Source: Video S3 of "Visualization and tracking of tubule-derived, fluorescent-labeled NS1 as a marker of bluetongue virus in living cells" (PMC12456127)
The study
The authors make recombinant bluetongue viruses (serotype 1) whose non-structural protein NS1 carries a fluorescent tag at one of several positions, and follow NS1 in living infected cells. NS1 is a very abundant viral protein known to exist in tubular and non-tubular forms.

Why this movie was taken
It is one of a set comparing viruses with eGFP at different positions in NS1. Here BSR cells (a BHK-21 hamster cell subclone) are infected with BTV1-NS1-156eGFP, with eGFP inserted between NS1 residues 156 and 157. No inhibitor is listed for this movie. Green is eGFP-tagged NS1; blue is Hoechst 33342, labelling nuclei; the grey background appears to be transmitted light (not stated). Single panel, laser scanning confocal. Cells were infected for 12 h, then stained for 30 min before imaging. Fields were chosen with cells just beginning to show green or not yet green. One image every 20 min, 73 frames (about 24 h if all are consecutive); no clock is printed. Scale bar 20 µm.

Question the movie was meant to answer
Where is the tagged NS1 within infected cells, and do its distribution and brightness change over time?

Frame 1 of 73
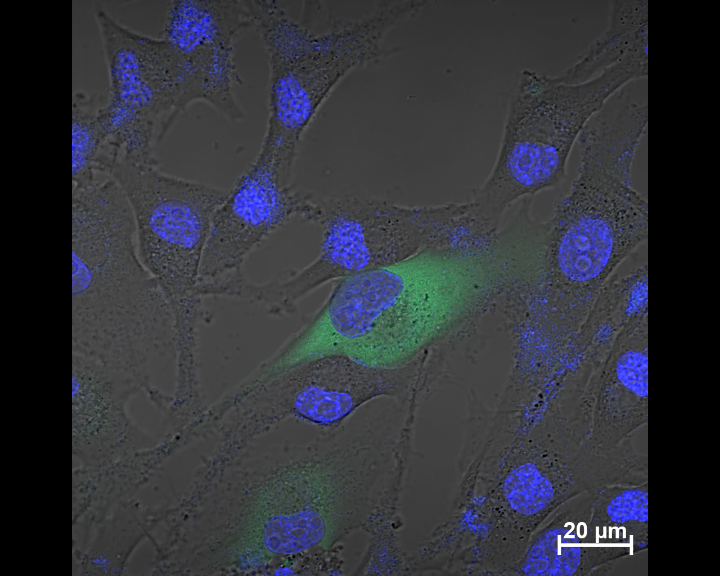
These hamster BSR cells are hosts for bluetongue virus, a double-stranded RNA virus that replicates in the cytoplasm. In other work, incoming cores transcribe the viral genome, host ribosomes translate the transcripts, and NS1 accumulates to very high levels. NS1 can assemble into tubules, but its non-tubular form has been linked to boosting viral protein synthesis. Here eGFP sits inside NS1, so fluorescence reports the protein's amount and location. The movie tests whether this tagged version stays dispersed or gathers into larger structures as infection proceeds.

About 12.5 h after infection, NS1 production is under way in only a few cells. One spindle-shaped cell is well ahead, a second is dimmer, and a faint trace appears in another at the field's edge. Touching neighbours show no detectable NS1; they may be uninfected or at an earlier stage. In the leading cell, NS1 fills the cytoplasm smoothly, with no resolvable tubules or large inclusions, though small assemblies could be missed. Its nucleus largely excludes NS1, fitting cytoplasmic synthesis and retention. Small dark gaps concentrated beside the nucleus are probably vesicles or other organelles that exclude the protein. The NS1-positive cells remain spread, with intact nuclei, so infection has not yet visibly damaged them.

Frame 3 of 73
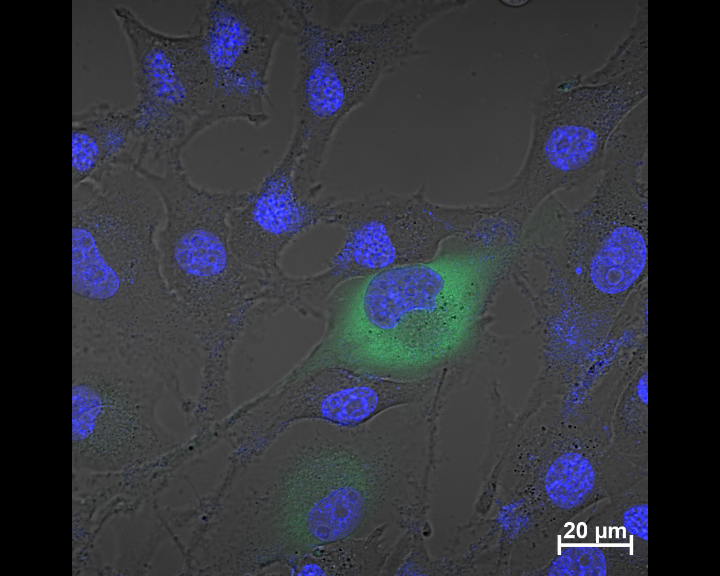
Over these 40 minutes the leading cell changes shape while its NS1 stays dispersed. It draws in the arm that reached toward its neighbour, and its body becomes shorter and broader. NS1 follows the cytoplasm, fading in the arm as it narrows and filling the widening body. This suggests that the tagged protein is still largely mobile, without large assemblies holding it in place. Overall brightness has not clearly risen, so any net accumulation is too slow to detect yet.

The same cell's nucleus becomes progressively indented on the side facing the organelle-rich zone, where NS1 is weaker. That zone is probably the centrosome and Golgi region, with the cytoskeleton or crowded organelles pressing on the nucleus; an unlabelled viral inclusion is another possibility. Uninfected-looking neighbours also move their edges, so ordinary motility may explain much of the reshaping.

The second cell remains dim and diffuse. The faint cell at the edge now shows its nucleus, with weak NS1 confined to the cytoplasm. No new cell has become clearly positive.

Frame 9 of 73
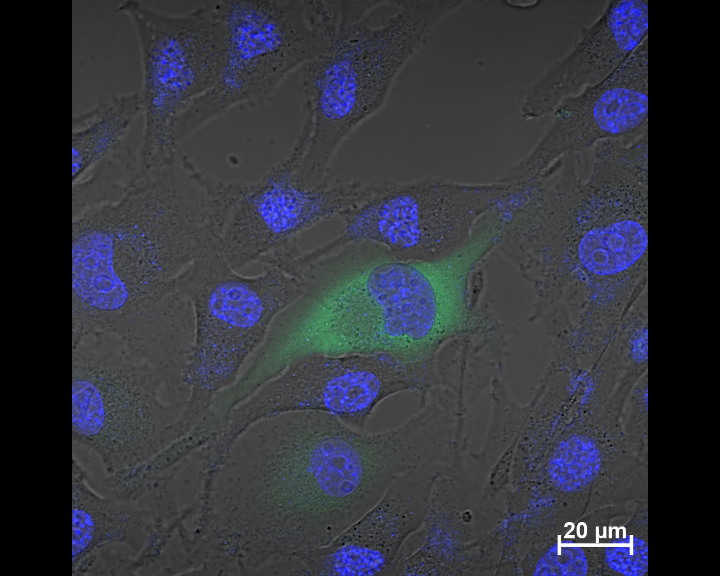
Over these two hours the leading cell repolarizes, and its NS1 stays evenly dispersed and moves with the cytoplasm. The organelle-rich, NS1-poor zone swings a little more than a quarter turn around the nucleus, toward the cell's thin trailing process, and the nuclear notch turns with it. The zone and notch moving together strengthens the idea that the zone presses on the nucleus. It also favours a centrosome-Golgi region, which in other migrating fibroblast-like cells often reorients along the migration axis, although a viral inclusion is still not excluded.

As the swing nears completion, the cell thickens its thin process on that side into a broad, tapering lobe, and NS1 flows in without leaving visible fibres or clumps behind. Its NS1 signal has not risen and looks slightly weaker at the end, probably because the cell has spread thinner, so strong net accumulation is not yet evident.

The second cell recentres its nucleus within its dim NS1. No new cell has become clearly positive, and the infected cells show no obvious damage.

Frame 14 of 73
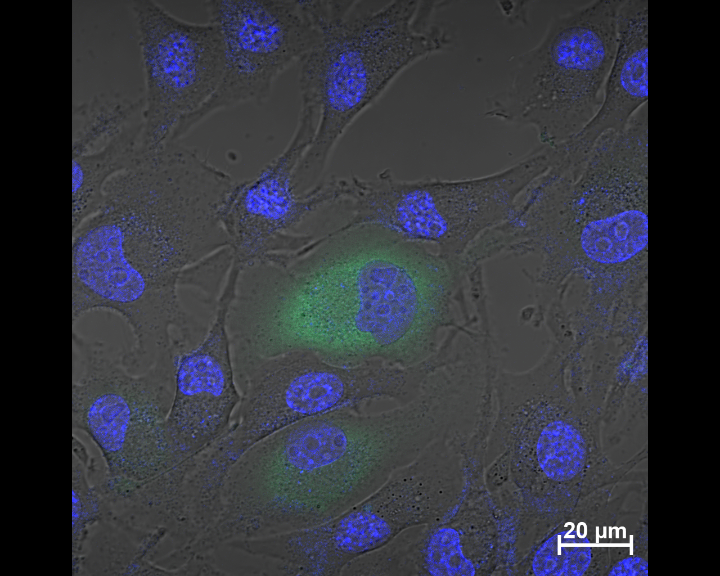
The leading cell gives up its elongated, two-ended shape and spreads into a broad, flat one, still without gathering NS1 into visible tubules or inclusions. It first withdraws the process on the nuclear side, then thins and retracts its long opposite tail. A wide lamella then spreads on the tail side as an NS1-negative neighbour migrates away, possibly because that neighbour frees substrate and relieves contact inhibition.

NS1 fades gradually into this lamella and stays strongest around the nucleus, probably because the margin holds little cytoplasm. The cell's NS1 dims by about a sixth; spreading out of the imaged plane can explain that even if synthesis continues. The organelle-rich zone and nuclear notch keep their side, so the earlier repolarization persists, but NS1 now looks more even across the zone.

The second cell shifts its nucleus off-centre, and its NS1 extends farther and becomes about a third brighter from a low start, suggesting slow accumulation. The edge cell moves further into view with faint cytoplasmic NS1. No additional cell becomes clearly positive.

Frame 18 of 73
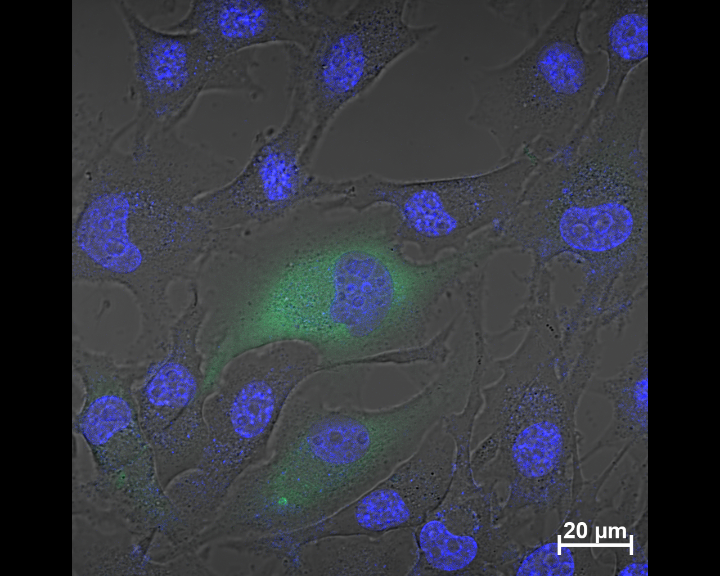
A compact NS1 focus is now visible, but in the second cell rather than the leading one. It lies in the cytoplasm away from the nucleus, is about 2 µm across and already looks weaker at its centre than at its rim, while the surrounding NS1 stays diffuse. It is distinct only at the end of these 80 minutes, so it may be newly assembled or may have moved into the optical plane. NS1 coating a vesicle or inclusion, or a curled tubule bundle, is plausible; capture in an autophagic vesicle is also possible, since bluetongue virus serotype 1 triggers autophagy in BSR cells [PMC4576199]. The edge cell, stretching out, shows a fainter spot, too weak to interpret alone.

The leading cell returns to a two-ended shape. Late in the interval it pushes a narrow process between two NS1-negative neighbours and extends a fainter one on the nuclear side. Diffuse NS1 enters both, so much of it still appears mobile, and the notch keeps its side. Its upper lamella stays broad but NS1-poor, consistent with thinness. The second cell elongates and brightens slightly, supporting slow accumulation. No new cell is clearly positive.

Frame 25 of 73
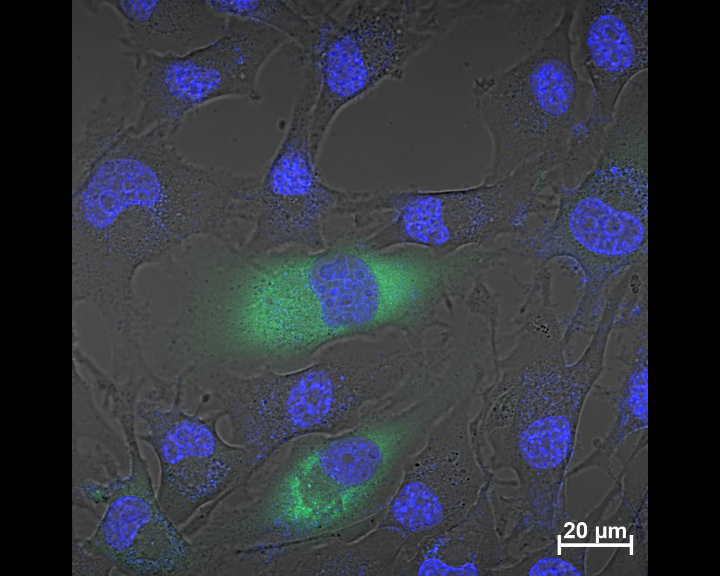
The second cell now shifts much of its NS1 from a diffuse pool into a coarse, clumped network, the clearest redistribution so far. Its ring-shaped focus sharpens over about an hour, confirming that it is not a solid clump; NS1 may coat a vesicle or inclusion, or form a curled bundle. The ring is then no longer distinguishable as many patches appear, and within about 40 minutes these join into an arc around an NS1-poor zone beside the nucleus. A small separate NS1 focus also becomes distinct and ends up inside that zone, so the zone does not exclude NS1 completely. Tubules bundling around crowded organelles would fit the arc, but aggregation or recruitment to membranes would too, since single NS1 tubules are too thin to resolve here.

The leading cell withdraws its narrow process, and its NS1 brightens yet stays diffuse. Much of that rise comes in one 20-minute step when nuclei across the field brighten and sharpen too, so a focus change contributes and faster synthesis cannot be inferred. The leader still carries more NS1 than the clumping cell, so abundance alone does not seem to trigger assembly; infection stage or local conditions may matter. The edge cell remains faint, and a large cell on the opposite side shows a weak haze, possibly early expression.

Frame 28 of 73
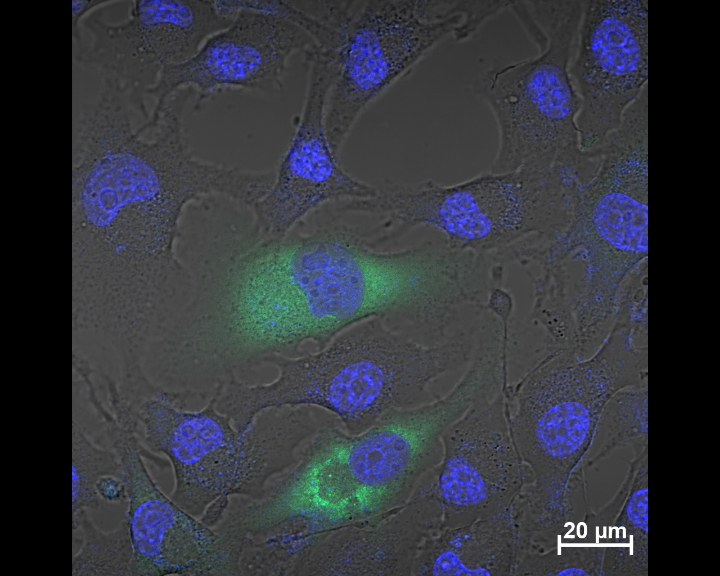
The second cell keeps its clumped NS1 network and adds to it, so the redistribution was not a passing fluctuation. Over this hour the arc thickens and closes further around the NS1-poor zone, and it travels with the nucleus as the cell elongates. That suggests the network is anchored to this juxtanuclear region, probably the centrosome and Golgi, perhaps as tubules packed among organelles. Membrane recruitment or aggregation would look similar. The small NS1 focus inside the zone persists throughout, joined by a fainter second one. In other infected BHK-21 cells NS1 gathers at the centrosome [PMC3874736], so such foci could mark it, but nothing here labels it.

The same cell's total NS1 signal rises by about a fifth, mainly in the network, while its diffuse NS1 reaches farther along the process beyond the nucleus at much the same level. Synthesis therefore probably continues alongside assembly, leaving a mobile pool.

The leading cell's NS1 remains diffuse and no brighter, perhaps slightly dimmer, strengthening the point that abundance alone does not set assembly. The edge cell and the opposite large cell stay faint, and no new cell is clearly positive.

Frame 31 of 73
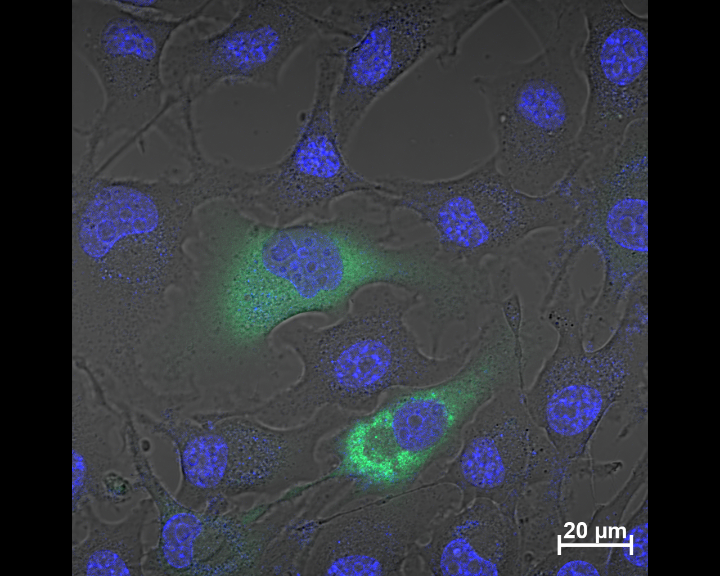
The second cell migrates toward its long process and carries its NS1 network along, while assembly spreads to the other side of the nucleus. Over this hour its rear draws in, leaving a thin tail with a trace of NS1, and the front process broadens and fills with diffuse protein. The ring tightens and brightens around the NS1-poor zone, which stays behind the nucleus. Compaction probably concentrates the signal, but distinct new clumps beside the front of the nucleus by the end suggest that more NS1 is also being assembled or recruited there. The network is thus cohesive enough to move with the nucleus, yet still coexists with a dispersed pool; its clumps do not distinguish tubule bundles from aggregates or membrane-bound NS1.

The leading cell shifts its nucleus away from an advancing NS1-negative neighbour and pulls back that edge. Its NS1 remains diffuse and no brighter. The faint cells change little, and no new cell is clearly positive.

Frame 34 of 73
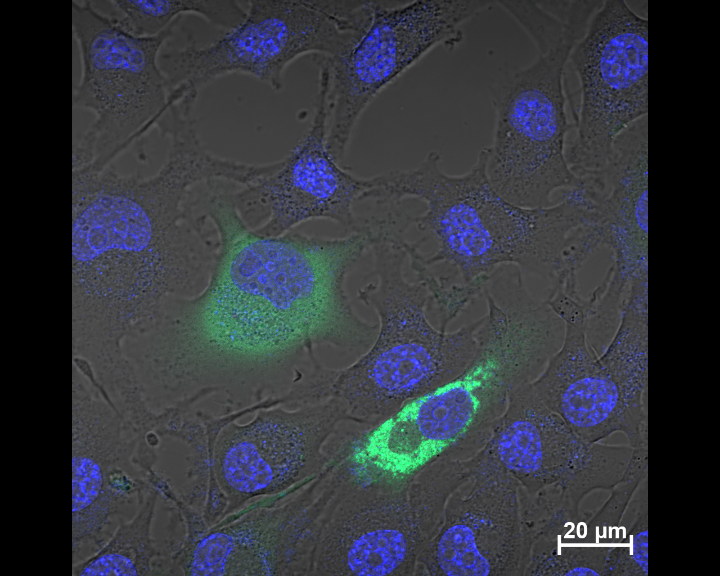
The second cell expands its NS1 network around nearly the whole nucleus and into the base of its front process. Over this hour the clumps along the nuclear flanks join into bright bands, then reach forward as strands and patches, while the ring behind the nucleus fills in and brightens. As the front process fans out, its diffuse NS1 fades, probably through both thinning and capture by the network. The network's overall brightening suggests that synthesis continues too, although compaction of this narrower cell would contribute. The NS1-poor zone keeps its sharp, rounded border and small internal focus, so something there still limits NS1 entry or assembly: crowded centrosome-Golgi organelles or an unlabelled viral inclusion would fit.

The leading cell withdraws its long process, leaving a thin remnant with a trace of NS1, and extends a new arm from its nuclear side. Its NS1 flows into that arm and stays diffuse, without clear brightening. No new cell is clearly positive.

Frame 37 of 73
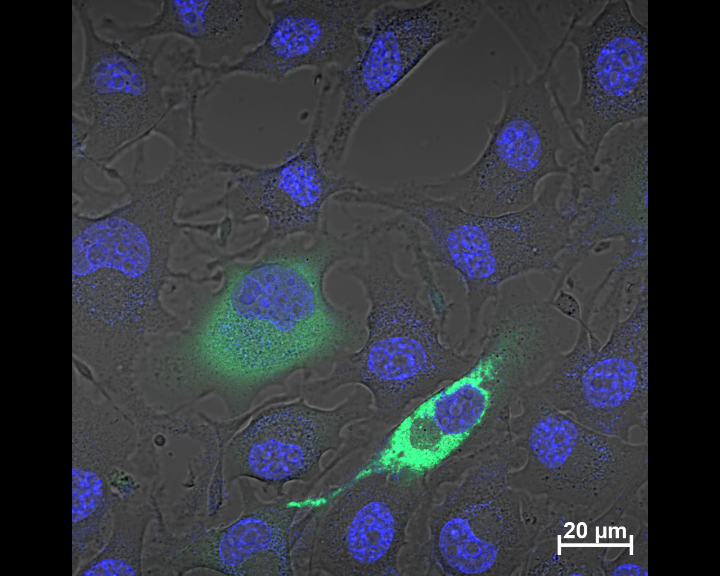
The second cell now carries assembled NS1 into its tail, so clumping is no longer confined to the region around the nucleus. The tail holds only a faint trace at first, then shortens toward the cell body. A bright, irregular streak appears near its tip, most strongly in the last 20 minutes. Retraction probably concentrates the tail's contents, but the uneven signal suggests local assembly or capture as well. Around the nucleus the network packs more densely, while the front process keeps only weak, diffuse NS1. The NS1-poor zone stays rounded and sharply bounded, with small internal foci, even as NS1 crowds its border. That makes an unlabelled viral inclusion somewhat more plausible, though crowded organelles could also hold NS1 out.

The leading cell withdraws its new arm and rounds its outline, but its NS1 stays diffuse and no brighter. The lower edge cell and the large cell on the opposite side still show only faint cytoplasmic NS1.

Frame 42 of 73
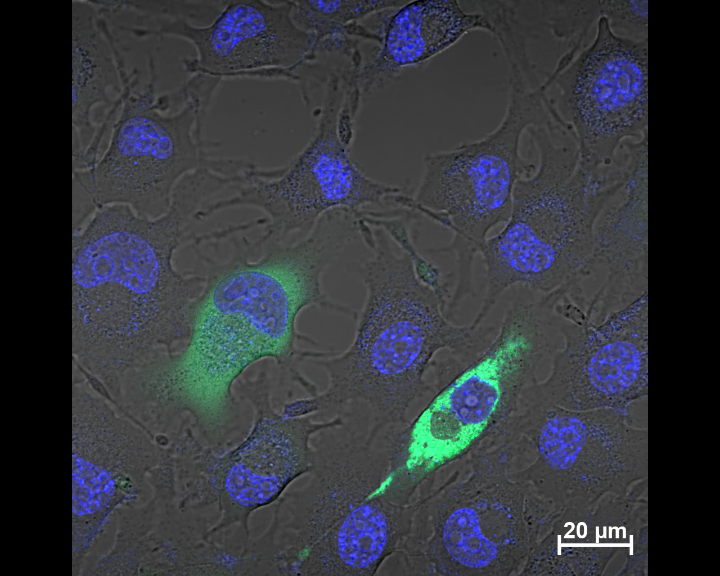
The second cell extends assembled NS1 along its whole length: the front process, weak and diffuse 100 minutes ago, fills steadily with granules and short strands until coarse NS1 nearly reaches its tip. Narrowing of that process would concentrate the signal, but the new texture points to local assembly, or to network moving forward. At the rear, the tail shortens toward the body as a bright streak, and a small NS1-containing piece is left behind, probably a still-adherent retraction remnant. The NS1-poor zone keeps its rounded, sharp border although NS1 is dense all round it, so a compact structure seems to be resisting entry; a viral inclusion still fits, without being proven.

The leading cell retracts one flank and pushes a lobe out on its organelle-rich side. Its NS1 follows smoothly, still unclumped and no clearly brighter. The faint strand near it, perhaps its abandoned process, draws into a small spindle.

The faint edge cell migrates out of view, and no new cell turns clearly positive.

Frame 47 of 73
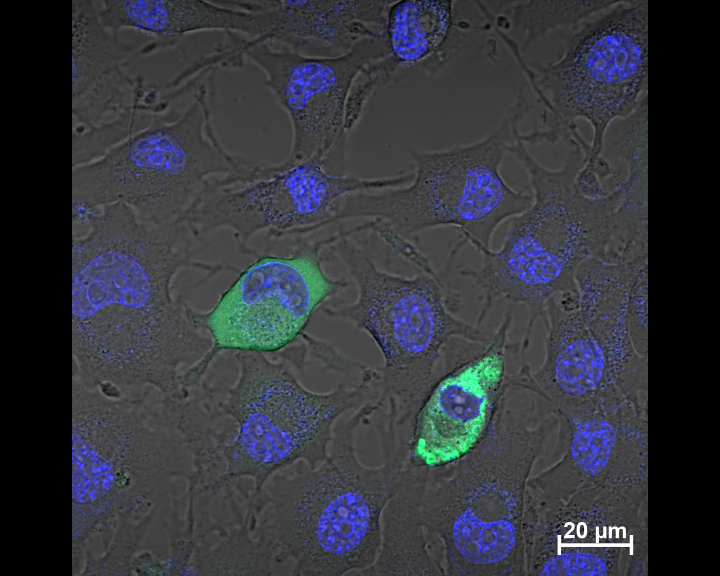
The second cell now contracts and loses its even packing of NS1, possibly an early sign of damage from infection. Over 80 minutes it pulls its tail into the body, carrying the assembled streak with it as a knot of bright clumps at the rear. Then, within the last 20 minutes, NS1 dims beside the nucleus and the cell loses about a quarter of its in-plane signal, leaving dense clumps at the rear and in the front process. The cell is shorter and its nucleus smaller and more angular. NS1 may be coalescing or leaving this area, but a rounding cell could also shift the network out of the optical plane. The NS1-poor zone loses its sharp contrast as its surroundings dim.

The leading cell draws in its lobe, abandoning the lobe's tip as a small NS1-containing piece, and compacts. Its nucleus folds more deeply around the organelle-rich zone. Its NS1 stays diffuse; it brightens by about a quarter while its outline shrinks by about a third, so thickening rather than synthesis explains it.

The neighbour just beyond its organelle-rich side shows a weak cytoplasmic NS1 haze. It was barely above background before and strengthens only slightly now. This is probably low expression, from either a slow initial infection or later spread.

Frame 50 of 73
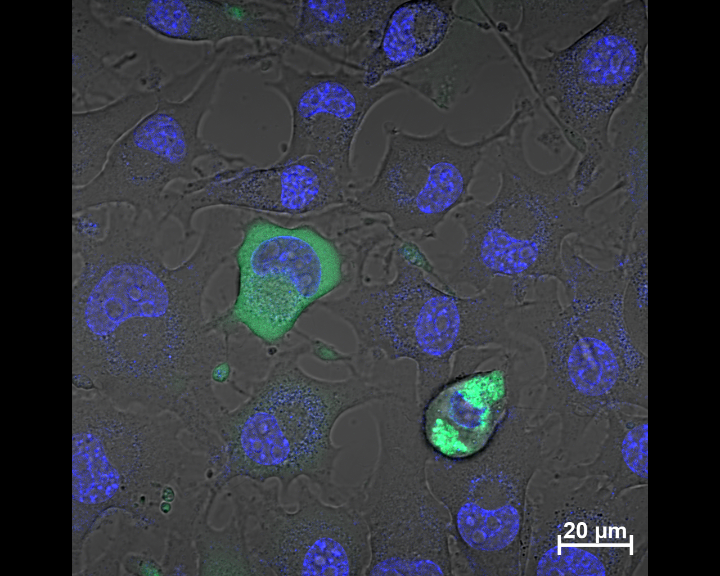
The second cell now rounds up, and the sustained change strengthens the case for infection-related damage. Over this hour it pulls in its front process, its nucleus shrinks and becomes angular, and its NS1 resolves into two dense clumped masses at opposite ends. The cytoplasm between them loses most of its diffuse NS1, fastest in the first 20 minutes. Capture by the clumps or leakage through a failing membrane could explain this; rounding out of the optical plane may contribute. The nucleus has not fragmented, so the mode of death, if it is dying, remains open.

The leading cell broadens with its NS1 still diffuse. Its detached process remnants draw into small spindles and beads that brighten as they compact, so concentration rather than synthesis probably explains their signal.

The cell below it stays faint, but its haze more than doubles over this hour without clumping, so it is probably accumulating NS1. A cell at the upper edge shows a compact NS1 focus from 20 minutes onward, through local assembly, movement into focus or uptake of an NS1-containing fragment.

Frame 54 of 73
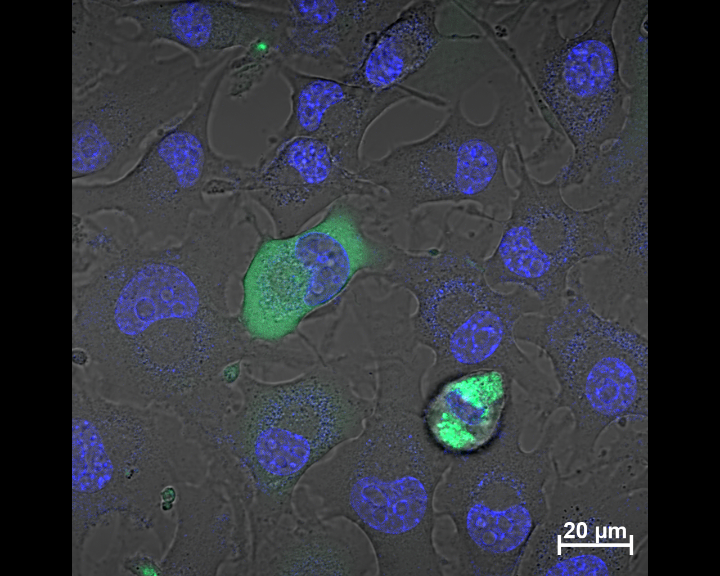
The second cell stays rounded and contracted, so its collapse was not a brief retraction. Over these 80 minutes its two NS1 masses stay dense and at opposite ends, while its nucleus remains small and becomes less sharply outlined. Cell death is increasingly likely, although nothing here shows membrane rupture or nuclear fragmentation. The persistence of the masses suggests that the clumped NS1 is stable and does not readily disperse.

The leading cell remains motile. It turns its nucleus toward a new tapering lobe, leaving the notch and organelle-rich zone behind, and diffuse NS1 grades into the thin margin. Brightness shows no sustained rise. Of its detached remnants, one dwindles to a small bead, probably through breakdown or uptake by neighbours, while the other persists as a compact bead near the cell below.

The upper-edge focus compacts and now lies beside the cell's margin next to a shrivelled fragment, so fragment-borne NS1 now looks likelier than assembly within that cell. The cell below the leader keeps its weak haze, perhaps marginally stronger, with no clumps.

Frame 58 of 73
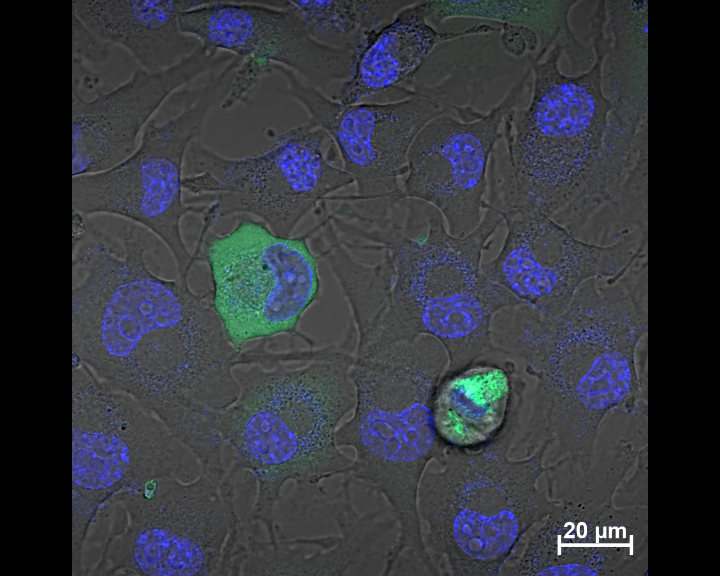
The leading cell reverses direction. Over the first hour it spreads the margin on its organelle-rich side while keeping the opposite lobe, then withdraws that lobe within the last 20 minutes, leaving the nucleus as a deep crescent near its rear edge. The organelle zone, recently behind the nucleus, again faces the advancing side. NS1 redistributes smoothly and stays unclumped, so this cell still shows abundant NS1 without visible assembly.

The second cell stays rounded, but one NS1 mass breaks into smaller, dimmer patches, mostly in the second half of the interval, while the other stays dense. This tempers the earlier inference that both masses are stable: the clumps may be dispersing or degrading, although movement out of the optical plane could look similar.

The upper-edge focus fades beside its shrivelled fragment, while the cell there shows a weak diffuse NS1 haze. Another faintly positive cell enters nearby, and the cell below the leader keeps its haze. These probably represent early or low expression, but whether they reflect viral spread or slow initial infections remains unclear.

